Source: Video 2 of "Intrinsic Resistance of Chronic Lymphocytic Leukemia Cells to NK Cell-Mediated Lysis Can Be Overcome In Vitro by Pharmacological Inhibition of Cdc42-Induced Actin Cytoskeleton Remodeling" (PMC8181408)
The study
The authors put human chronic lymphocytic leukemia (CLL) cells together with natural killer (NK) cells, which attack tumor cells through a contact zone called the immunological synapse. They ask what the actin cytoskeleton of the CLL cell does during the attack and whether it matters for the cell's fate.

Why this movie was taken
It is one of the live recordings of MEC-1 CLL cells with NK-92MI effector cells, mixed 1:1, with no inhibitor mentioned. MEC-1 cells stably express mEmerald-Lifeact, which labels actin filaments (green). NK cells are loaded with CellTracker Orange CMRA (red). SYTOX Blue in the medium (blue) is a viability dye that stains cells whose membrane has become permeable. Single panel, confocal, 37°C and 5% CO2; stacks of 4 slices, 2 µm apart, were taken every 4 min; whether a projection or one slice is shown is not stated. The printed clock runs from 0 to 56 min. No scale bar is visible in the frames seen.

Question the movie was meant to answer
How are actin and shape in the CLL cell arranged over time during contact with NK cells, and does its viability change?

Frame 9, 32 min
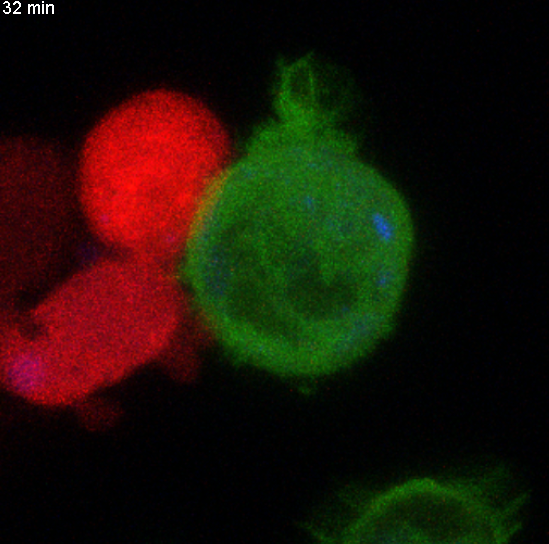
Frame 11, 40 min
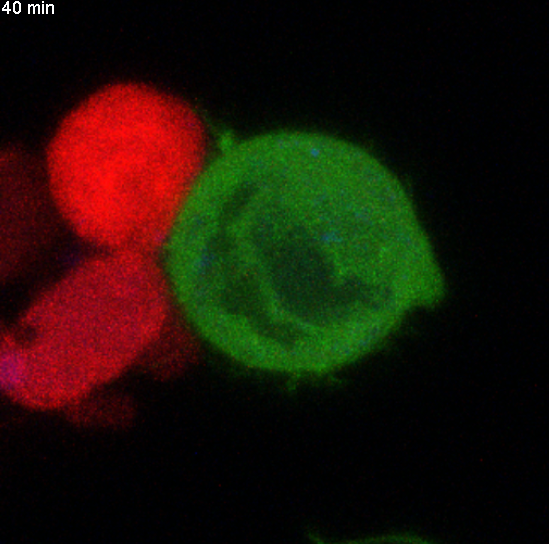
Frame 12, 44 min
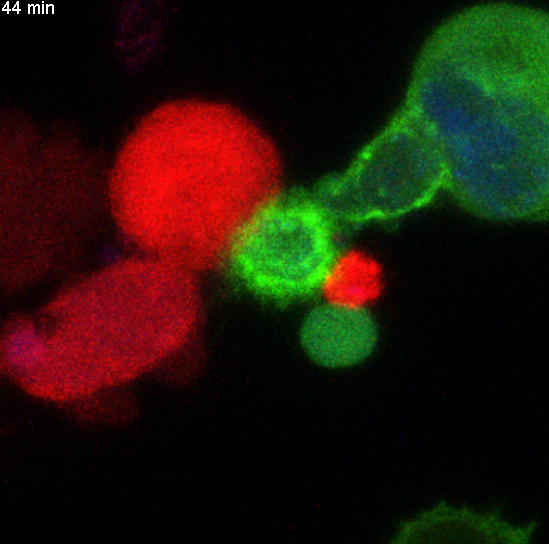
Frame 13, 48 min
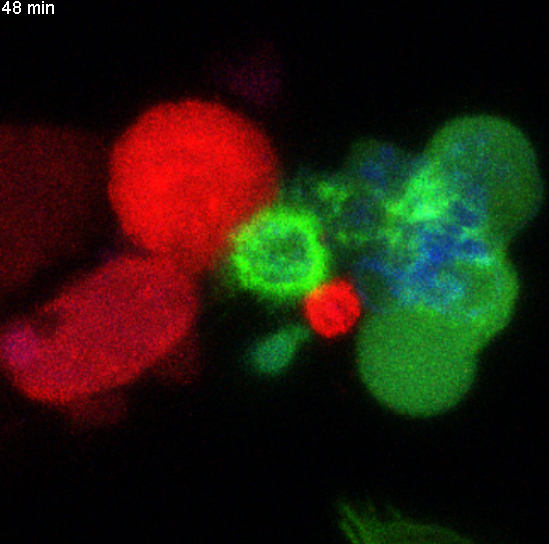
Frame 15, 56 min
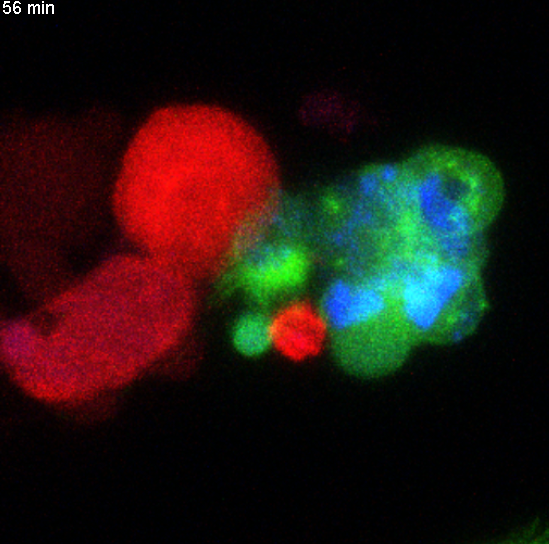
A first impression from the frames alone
The nucleus-bearing body separates from an actin-rich remnant held at the NK cell, then comes back. Frames show: at 40 min the target is one rounded cell. At 44 min a small Lifeact ring sits on the first NK cell, a neck with bright, beaded Lifeact edges and a dim interior leaves it, and a large round body with SYTOX-filled lobes lies away from the killers. By 48 min the SYTOX-bearing mass is again close to the ring and the neck is gone. Both NK cells and the lower CLL neighbour stay in place, so bulk flow or stage drift does not explain it. Inference: the cortex may contract around the adhesive synapse and squeeze the nucleus and cytoplasm out, geometrically like enucleation, before the tether recoils. This differs from ordinary symmetric apoptotic blebbing. The 4-min gap and the body's cropping at the field edge leave an incoming second cell possible.

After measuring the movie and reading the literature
Dying leukemia cell swings out, leaving actin knob
In one filmed leukemia cell dying beside natural killer cells, a single frame shows a SYTOX-stained body well away from the killer on a neck while a dense actin knob stays at the contact, and four minutes later the stained mass lies close again; what moved it, and whether it is certainly one cell, cannot be told from this movie.

What cannot be tested comes first. This is one dying cell, displaced in one of 15 frames. The only other movie holds a surviving target that shows nothing similar (0 of 1). No inhibitor, nuclear label, wider field or faster series exists here, so neither the cause nor the identity of the displaced body can be settled.

What is seen is clear. At 40 min the leukemia cell is round and pressed against two killer cells. At 44 min a dense actin knob sits at the killer contact, a neck with bright actin edges leaves it, and a large body with SYTOX-stained lobes lies beyond. The view itself jumps by 54 pixels in this interval, so I measured from the killer cell. The body goes from 157 pixels to about 330, then 251, 226 and 225. That is an outward step of two thirds of a cell diameter, nearly half recovered by 48 min. The killer's radius does not change, so focus alone is not the cause. A beaded bridge remains at 48 min; the neck is not simply gone.

One dying cell in pieces is the best account (about 0.78). The knob lies inside the old outline, no second remainder is left, and body plus knob make 0.74 of the earlier volume if both are spheres. Three results limit this. A touching green vesicle joins the knob at a higher threshold than the body does, so joined signal does not prove joined membrane. Summed green rises by 48% from 40 to 48 min. The body is cut by the field edge.

Squeezing-out by contraction has no measured support. The outline grew from 24 to 40 min rather than shrinking. Free bodies appear together with the view jump, so a push on a loosely held dying cell is at least as likely. The first reader's argument against flow fails, because firmly attached neighbours would stay put in flow as well.

The paper shows this cell in Figure 2D as lysed and blebbing. The 48-min panel includes the knob, but the panels skip 44 min. Supplementary Figure 2C plots its SYTOX rise. The passages read do not mention the separation.

The nearest paper I opened is the 'footprint of death', an actin-rich, DNA-free remnant left on the substrate by dying adherent cells. What is left as new is one example at a killer-cell contact. It is a detail of an ordinary death, worth faster filming before any claim of enucleation-like expulsion.

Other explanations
Causes of displacement if one cell (they can combine):
1. External push or flow swings a loosely held dying body on its tether. For: 54-px view jump and new free bodies in the same interval; well-attached neighbours staying put does not exclude it. Against: no flow is seen directly and the view jump may be only re-centring. About 0.4.
2. Large polar blebbing during lysis. For: several round blebs at 48-56 min; the authors' reading. Against: at 44 min SYTOX-filled dark lobes lie in the far body, so it is more than an empty bleb. About 0.3.
3. Cortical contraction at the synapse. For: dense Lifeact knob. Against: not measured, no shrinkage beforehand. About 0.2.
Not one cell:
4. A second CLL cell entered, and the knob is the shrunken first target or separate. For: field-edge cropping, rise in summed green, continuity test not specific. Against: SYTOX-filled lobes at once, no other remainder of the first cell, volume 0.74 and not above 1. About 0.17.
Artefacts:
5. Focus change alone: NK radius 65 px at both 40 and 44 min. Below 0.05.
6. Saturation: saturated green pixels are few, 252-404 in frames 11-14, too few to make the shapes.

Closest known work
Nearest, PMC12528690 (passages read): 'footprint of death'. Adherent apoptotic cells retract and leave an F-actin-rich remnant, free of nuclear DNA, on the substrate; ROCK1-dependent. Same: actin-rich remnant stays where the cell adhered. Differs: substrate rather than an NK cell; branched tracks rather than a knob; no displaced-and-returned body in the passages read. Left as new: one example of an actin-rich knob at an NK contact with the body displaced for one frame.
PMC4490561 (passages read): apoptotic T cells form large blebs separated through apoptopodia; monocytes form beaded strings without nuclear material. Same: strings between parts of dying leukocytes. Differs: no killer contact.
PMC8323222 (passages read): NK killing of epithelial targets with large blebs and leakage; no held remnant in the passages read.
PMC10585106 (passages read): review of target-side actin; no such event in the passages read.
PMC10042736 (opening only, a check, not opened): nuclear expulsion as DNA-protein release in apoptotic tumor cells; a different product.

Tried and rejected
Alignment to the NK cell: displacement survives the view shift. Focus: rejected by steady NK radius. Saturation: rejected. Continuity by threshold: run with controls and found not specific, since a touching vesicle joins at a higher threshold than the body. Volume balance: 0.74, not decisive. Summed green: rises, so no support for conservation. Shrinkage before collapse, expected of simple contraction: not found, outline grows. Repetition: no second dying cell. Literature searches: no NK-held actin remnant with a displaced body in the titles and openings returned.

